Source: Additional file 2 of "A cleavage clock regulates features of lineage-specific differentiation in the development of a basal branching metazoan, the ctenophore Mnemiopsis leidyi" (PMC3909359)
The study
The authors treat early Mnemiopsis embryos with drugs acting on cell division, DNA synthesis, transcription or translation, and ask how the early cleavages relate to the later formation of two cell types, comb-plate cells and light-emitting photocytes.

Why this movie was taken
It documents the basic drug treatment on a single embryo. Cytochalasin B, an inhibitor of actin filament polymerization used here to interfere with cytokinesis, was added to a wild-collected zygote during its first cleavage. Cleavage in this species is unipolar: the furrow enters from one side. The movie is a single-panel DIC (transmitted light) time-lapse with no fluorescent marker, so grey levels show relief and not a specific molecule. The indentation in the first frame is the cleavage furrow. Scale bar 50 µm. The frame interval, total duration, exact dose and the frame at which the drug was added are not stated, and no clock is printed.

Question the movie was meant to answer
How do the zygote and its cleavage furrow behave over time when cytochalasin B is added during first cleavage?

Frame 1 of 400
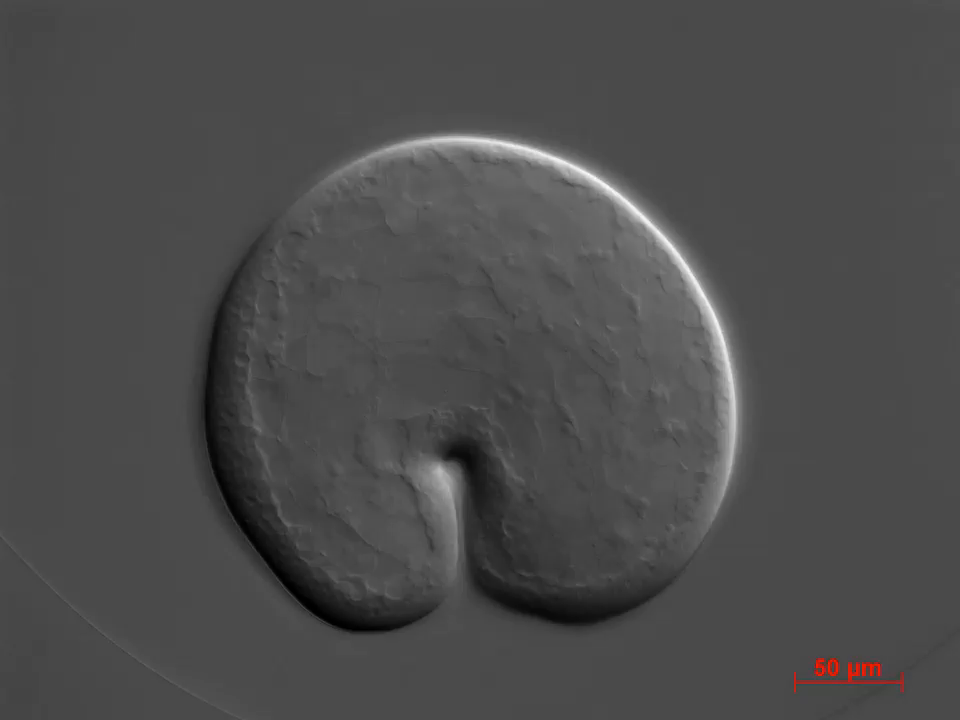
The Mnemiopsis zygote is partway through first cleavage, with one furrow cutting in from a single side while the opposite cortex stays smoothly rounded. The egg is about 240 µm across and the furrow has gone in roughly 70 µm, about a third of the way, so the two future blastomeres still share a broad bridge of cytoplasm. In ctenophore eggs generally, a thin, granular ectoplasm surrounds an endoplasm packed with yolk vesicles; the finely textured rim and the coarser, wrinkled relief inside fit that organisation. The faint arc well outside the egg is probably its envelope.

From other work, the mitotic apparatus lies close under the cortex at the animal pole, so furrowing starts there, and the site later marks the oral end. Actin and myosin are thought to contract at the advancing furrow tip, here the rounded inner end of the cleft between two closely apposed lobes, while new surface is added to its walls.

Cytochalasin B blocks growth of actin filaments, so the experiment asks whether a furrow already under way can advance, or even hold its shape, without actin renewal. The furrow looks well formed and the surface is free of blebs, but one frame cannot show whether it is still advancing or whether the drug has acted yet.

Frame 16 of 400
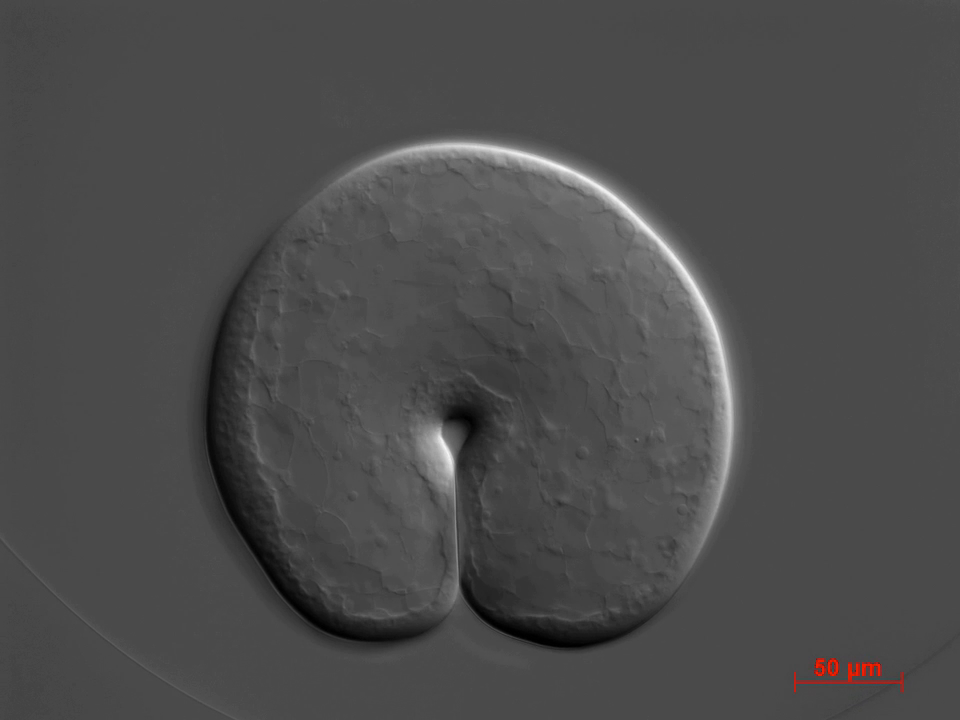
First cleavage is still advancing, so the contractile machinery at the furrow tip is working and cytochalasin B has not yet visibly stopped it. The tip has moved about 18 µm farther toward the opposite cortex, fairly steadily, and the lobes extend slightly beyond their earlier limit. The cytoplasmic bridge has narrowed from roughly 147 to 125 µm.

Behind the tip, the two future blastomeres have pressed their new walls together into a thin, straight seam, leaving a small teardrop-shaped space at the furrow head. That shape fits active contraction concentrated at the tip, with the walls behind it closing together, perhaps by adhesion or simply by the lobes rounding against each other. Granular cytoplasm rims the advancing head, consistent with ectoplasm travelling with it, although sharper focus also makes the texture clearer.

The opposite cortex remains smooth, without a second furrow, so cleavage is still unipolar. This continued advance could mean that the drug has not yet been added, has not taken effect, or that existing filaments are sufficient for now.

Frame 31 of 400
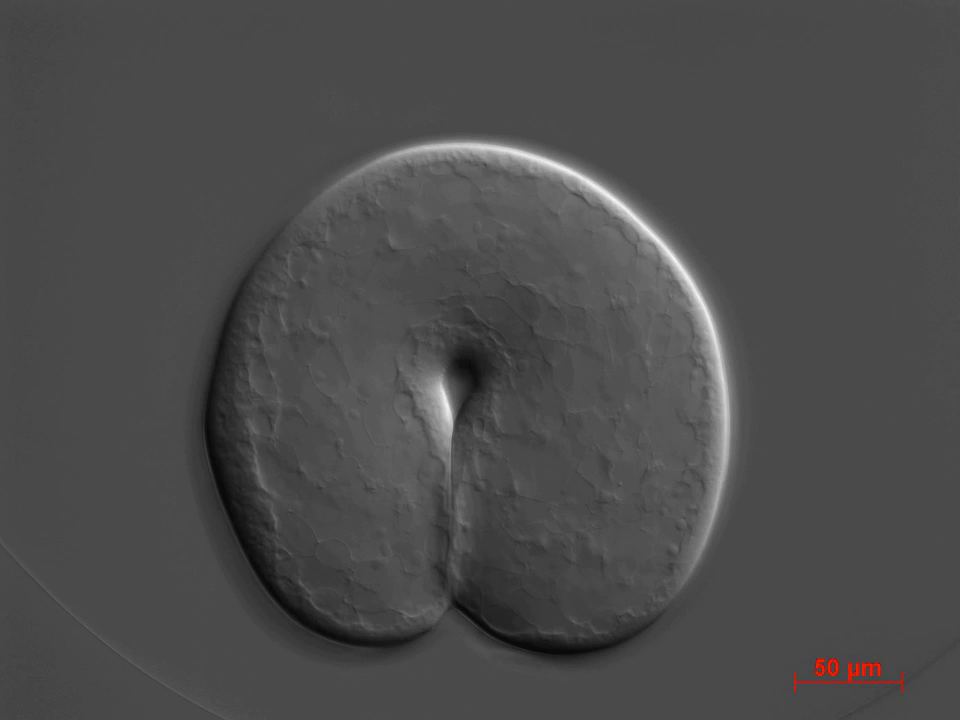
First cleavage is still advancing, and somewhat faster, so the furrow shows no sign yet of failing for lack of actin renewal. The tip has moved about 27 µm, against 18 µm over the previous equal interval, and is now past the middle of the egg, with a cytoplasmic bridge of roughly 99 µm.

The two future blastomeres are also closing against each other at the outer end: the notch between their lobes has become shallower, so the seam now grows in both directions. That fits adhesion or cortical tension pressing the walls together, while fresh membrane is probably added as they lengthen. The space at the head persists as a longer teardrop, showing that the advancing tip stays ahead of wall closure.

Granular cytoplasm still caps the tip and now lines more of the walls, strengthening the idea that ectoplasm travels with the furrow. The cortex remains free of blebs and the opposite side uncut. Cytochalasin may be absent or not yet effective.

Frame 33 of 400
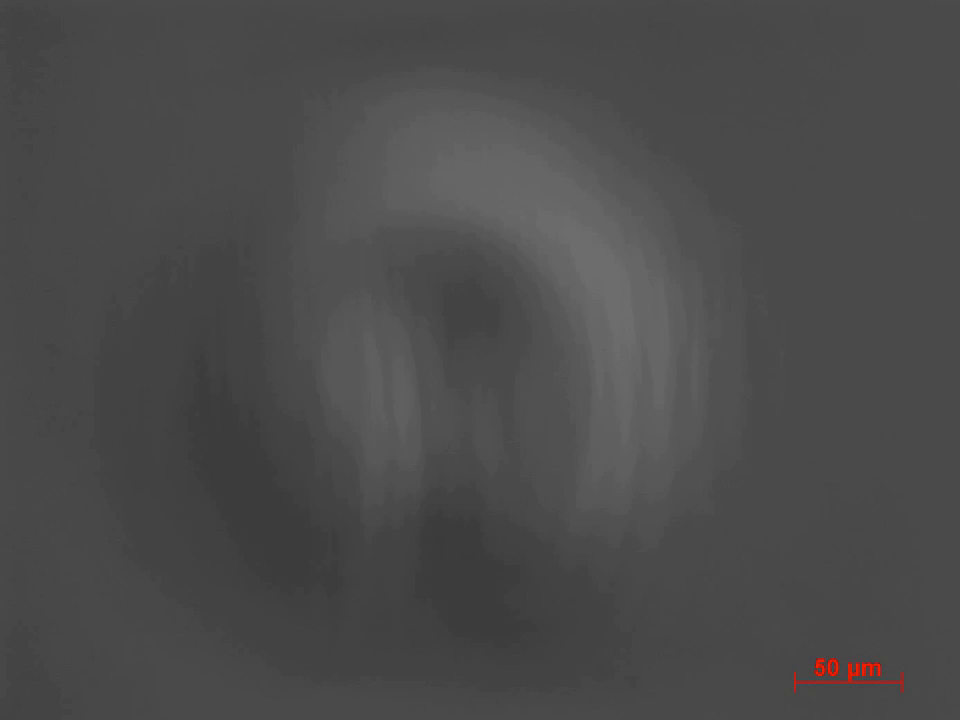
The zygote cannot be shown to have changed here: the abrupt blur is a loss of focus, not lysis or collapse of the furrow. Just before it, the egg still had its single furrow, with the two lobes pressed together behind an open head. The wider, softer head, the blurred egg rim and the more conspicuous rounded vesicles and granules at that moment fit a different optical plane through the cytoplasm, so they are not evidence that the furrow was relaxing or the yolk rearranging. Small particles beside the uncut pole came into view with the same shift of plane, so they need not have been added to the water.

Such a sudden disturbance could be the moment cytochalasin B was pipetted into the dish, though nothing in the frame marks it. If so, the advance seen earlier was most likely normal, drug-free cleavage, and the reading that existing filaments were resisting the drug becomes less likely. The real test would then start now: whether a furrow past mid-egg can hold its depth once actin filaments stop being renewed.

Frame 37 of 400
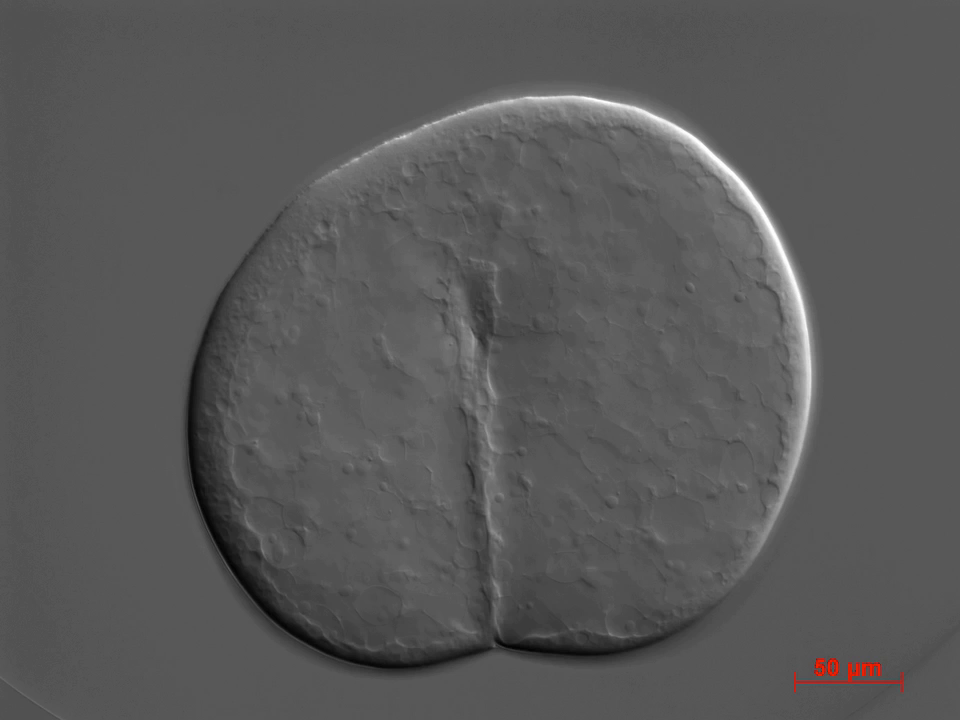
The zygote has come through the disturbance intact, and its furrow is deeper: the two lobes still meet along a closed seam, and the cytoplasmic bridge is about 73 µm, roughly 28% of the egg's length along the furrow against 43% before the blur. Cleavage therefore kept advancing, but I would not read a speed from this gap. The background brightened at the same step, so filming was probably interrupted for an unknown time.

The egg's outline is also suddenly larger, about 281 µm across the furrow and 259 µm along it, against 235 and 230 µm. The unequal stretch argues against a change of magnification alone. The egg may have rolled, been pressed flatter when the drug was added, or spread as it cleaved; the cause cannot be told from this frame.

The furrow head has changed from an open teardrop to a narrow, angular slot, and the seam behind it is more crinkled than the earlier straight one. Weakening tip tension could do this, but so could a different optical plane. The cortex on one side of the uncut pole is flattened and finely rough, either from being pushed or as an early cortical response. If cytochalasin B has just gone in, sustained slowing, or retreat of the seam, would be clearer evidence of actin loss.

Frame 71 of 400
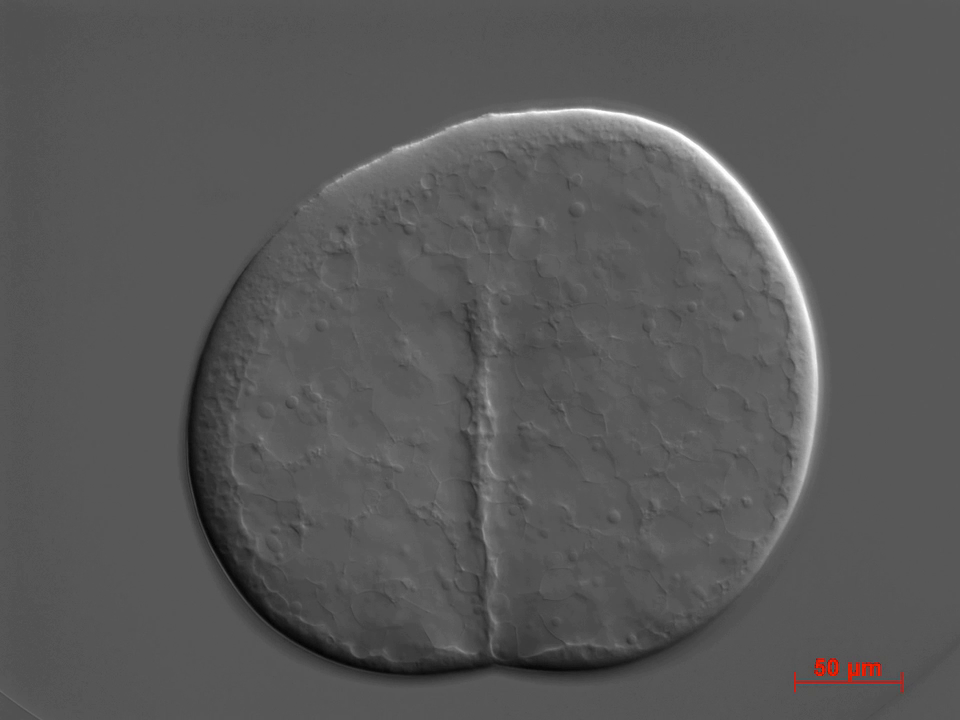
The furrow has stalled and its walls have begun to back out, the first good evidence that cytochalasin B is acting. At its earlier pace of more than 1 µm per frame, it should have cut another 40 µm or more by now, yet the cytoplasmic bridge is still about 75-80 µm. Meanwhile the whole seam has slid about 12 µm toward the furrow's outer end, while yolk well to either side moved only about 3 µm the same way. The slip fades with distance on both sides, so it belongs to the furrow walls and is not a roll of the egg.

The open slot at the furrow head filled with granules and closed progressively, leaving a granular seam that fades into the endoplasm. This supports weakening tip contraction: without actin renewal the ring probably no longer pulls ahead of its walls or anchors them at depth, although the two walls stay pressed together. The bottom of the notch between the lobes moved outward about 8 µm, so the blastomeres are rounding into a common outline, as expected if the furrow is letting go.

Near the uncut pole, the finely granular ectoplasm looks thicker beneath the flattened, slightly rough surface. It may be accumulating there as the cortex weakens, though a tilted egg could give a similar view.

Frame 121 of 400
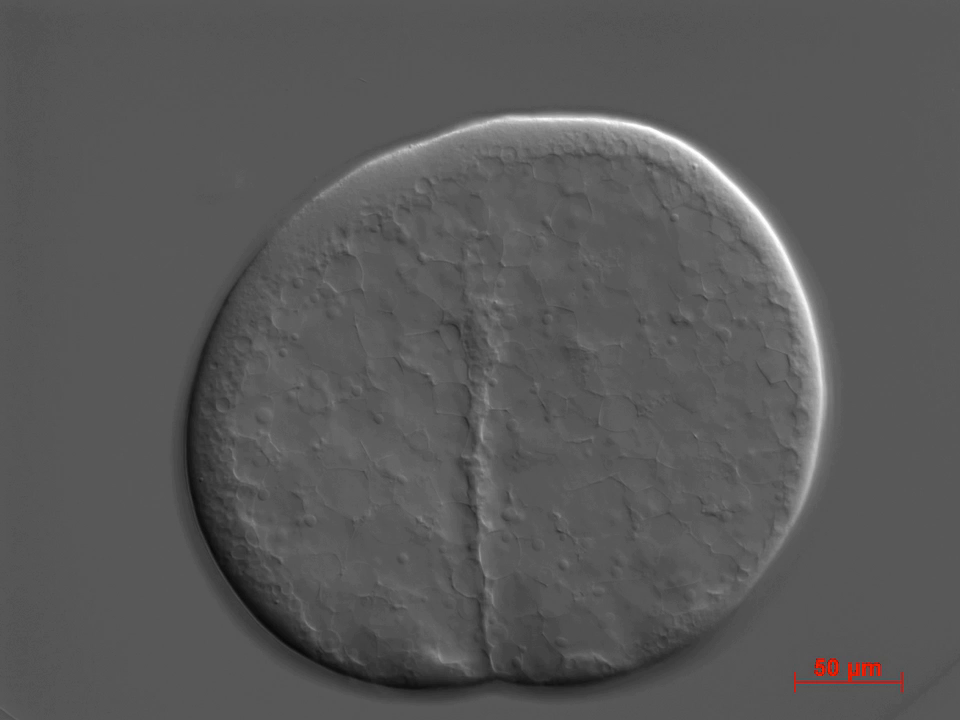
First cleavage is now regressing slowly, because the seam is sliding back out of the egg. Over these 50 frames the walls moved about 13 µm toward the furrow's outer end, while the yolk farther to each side moved only about 1-4 µm. The continuous crisp seam now begins roughly 118 µm from the uncut cortex, against about 80 µm before. Granules fill the track it has left, fading toward the uncut pole.

Cytochalasin B has therefore probably disabled contraction at the tip and its hold on the inner walls. The walls are not peeling apart: they stay apposed while they withdraw together. The bottom of the outer notch also moved outward by about 6 µm, so some of the wall is probably being drawn into the surface as the lobes round up.

The egg's outline has broadened by about 4 µm. A softened cortex letting the egg settle flatter would fit, though such a small change could also come from a shift in focus. The rough surface beside the uncut pole gradually smoothed instead of growing into blebs, which weakens the idea that it began a lasting cortical breakdown. Granular ectoplasm still forms a thick layer there.

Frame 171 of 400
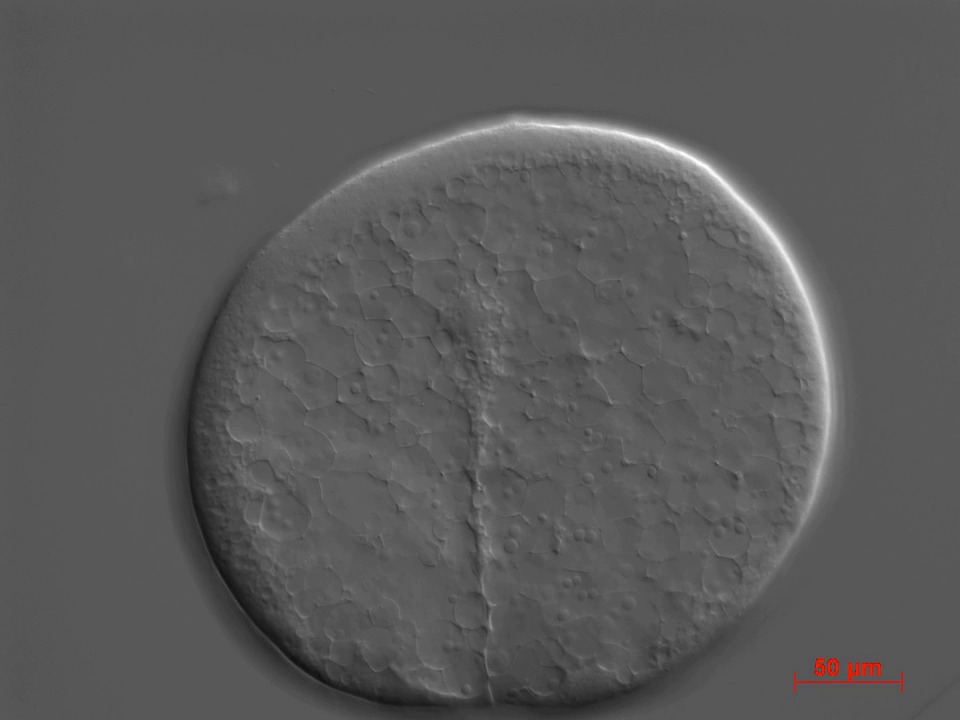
The furrow keeps backing out, now mainly at its outer half. That part of the seam slid another 12 µm or so toward the surface, against about 4-7 µm for the yolk around it, and the notch between the lobes is almost gone. The inner part moved less, about 4-6 µm, and the clear seam still begins about 125 µm from the uncut cortex, close to where it began before. Without actin renewal the walls probably have nothing to hold them at depth, and they are being taken up into a surface that is regaining a single outline.

The patch of granules left along the former inner path has become wider, so ectoplasm carried in by the furrow may be spreading into the endoplasm. DIC does not show membrane directly, so inner walls could also persist out of focus there. The outer seam stays closed and has become thinner and straighter.

At the uncut pole, the thick ectoplasm persists and the surface has drawn into a small, blunt corner, not a bleb, whose cause is unclear. Yolk vesicles show sharper polygonal borders, which may simply reflect a shifted optical plane.

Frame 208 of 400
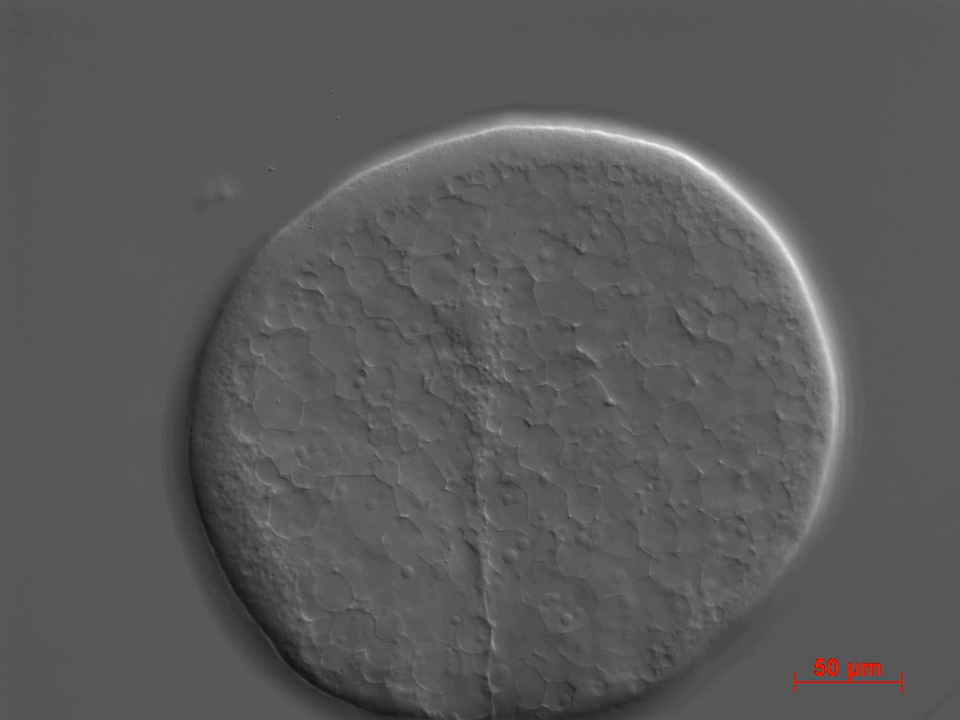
The furrow is still regressing, with no sign of contraction resuming. The clear seam now gives way to granules roughly 150 µm from the uncut cortex, against about 125 µm before, although the fading edge makes this approximate. The outer seam slid a further 6-10 µm toward the surface, a few micrometres more than the yolk beside it, while the inner part moved only about 3 µm, so the inner end is now being lost more by fading than by sliding. Beyond it, a broad granular column still marks the former cleavage path, so the ectoplasm carried inward has not yet mixed fully into the yolk. The inner walls are probably coming apart or being taken back in, though a slight focal shift could also soften them.

The small corner at the uncut pole has softened. Meanwhile the cortex has developed shallow flats and bends along its flank, without blebbing. Uneven loss of cortical actin could let tension vary from place to place. The egg has also broadened by a few micrometres, which fits a softer cortex, while yolk vesicles keep shifting slowly, so the interior remains mobile.

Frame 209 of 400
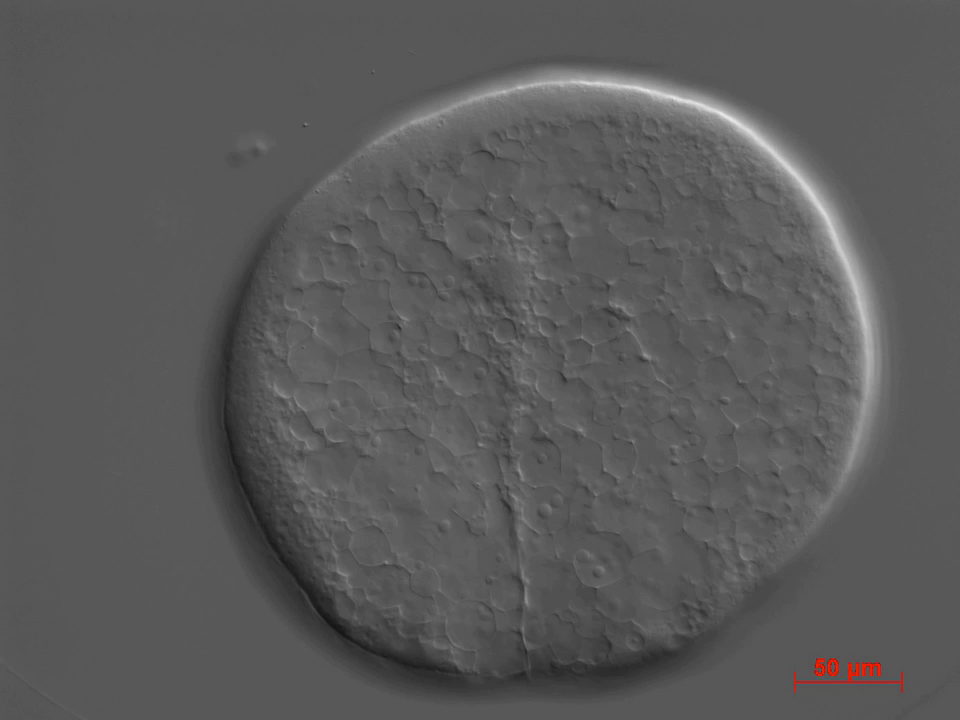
The zygote itself barely changed in this step. The particles in the water shifted together with the egg, so the specimen was recentred and the cortex did not move or contract. The broad granular column still marks the old cleavage path, the crisp seam gives way to it at about the same depth as before, and most yolk vesicle borders can be matched one for one. Small differences among the vesicles fit a slight change of optical plane.

The shift does bring the furrow's outer end back into view. The seam still reaches the surface there, at a very shallow notch between two almost continuous lobes. The first-formed walls therefore remain apposed right out to the egg surface while the inner part of the furrow fades, consistent with adhesion holding the older walls without active pulling. The smooth surface on both sides of the notch, without blebs or reopening, fits a cortex that has lost furrowing tension but remains intact.

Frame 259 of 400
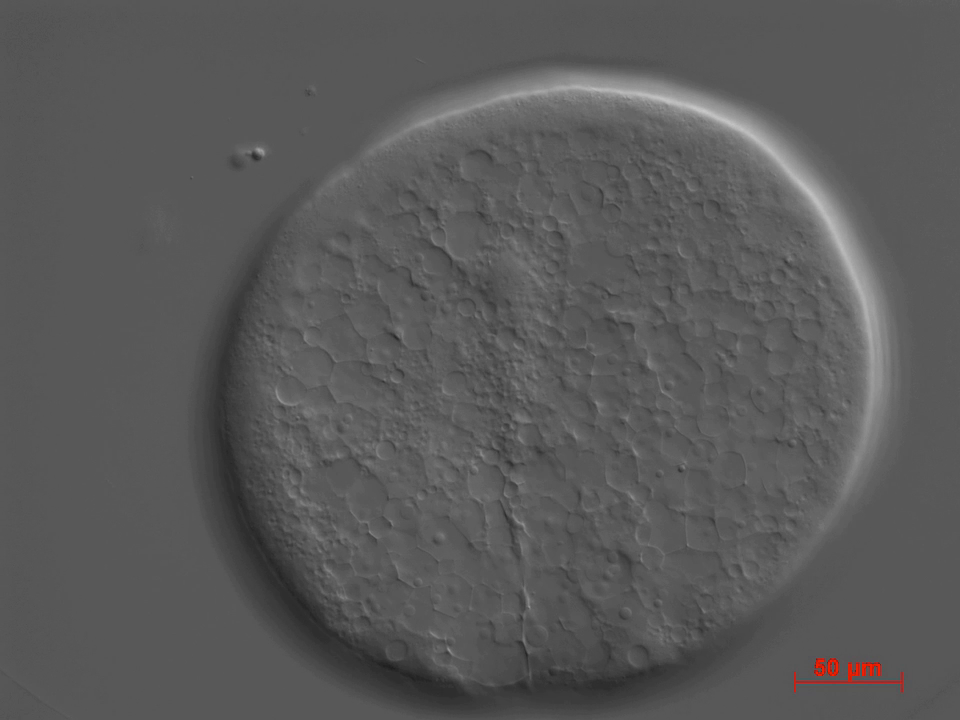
The seam is being lost at its inner end, but it no longer backs out of the egg: over these frames it moved no more than the yolk beside it. The clear line now begins roughly 190 µm from the uncut cortex, against about 150-160 µm before, leaving the two halves joined by a longer stretch of common cytoplasm. Its inner part has become kinked, and a rounded vesicle sits beside its end, so yolk seems to be moving in where the walls no longer hold a straight partition. The inner membrane is probably being taken apart or taken back in, while the older outer seam stays closed.

The granular column has gradually widened and frayed, and more granules lie among neighbouring yolk vesicles. Furrow-borne ectoplasm may therefore be mixing back into the endoplasm. However, the egg's rim blurred steadily while particles in the water sharpened, so the optical plane was drifting off the egg's widest level, and part of both the fading and the extra granules will come from that.

The flats along the egg's flank smoothed into a rounder curve without blebbing. They were temporary, which suggests the weakened cortex still has enough tension to restore a single rounded outline.

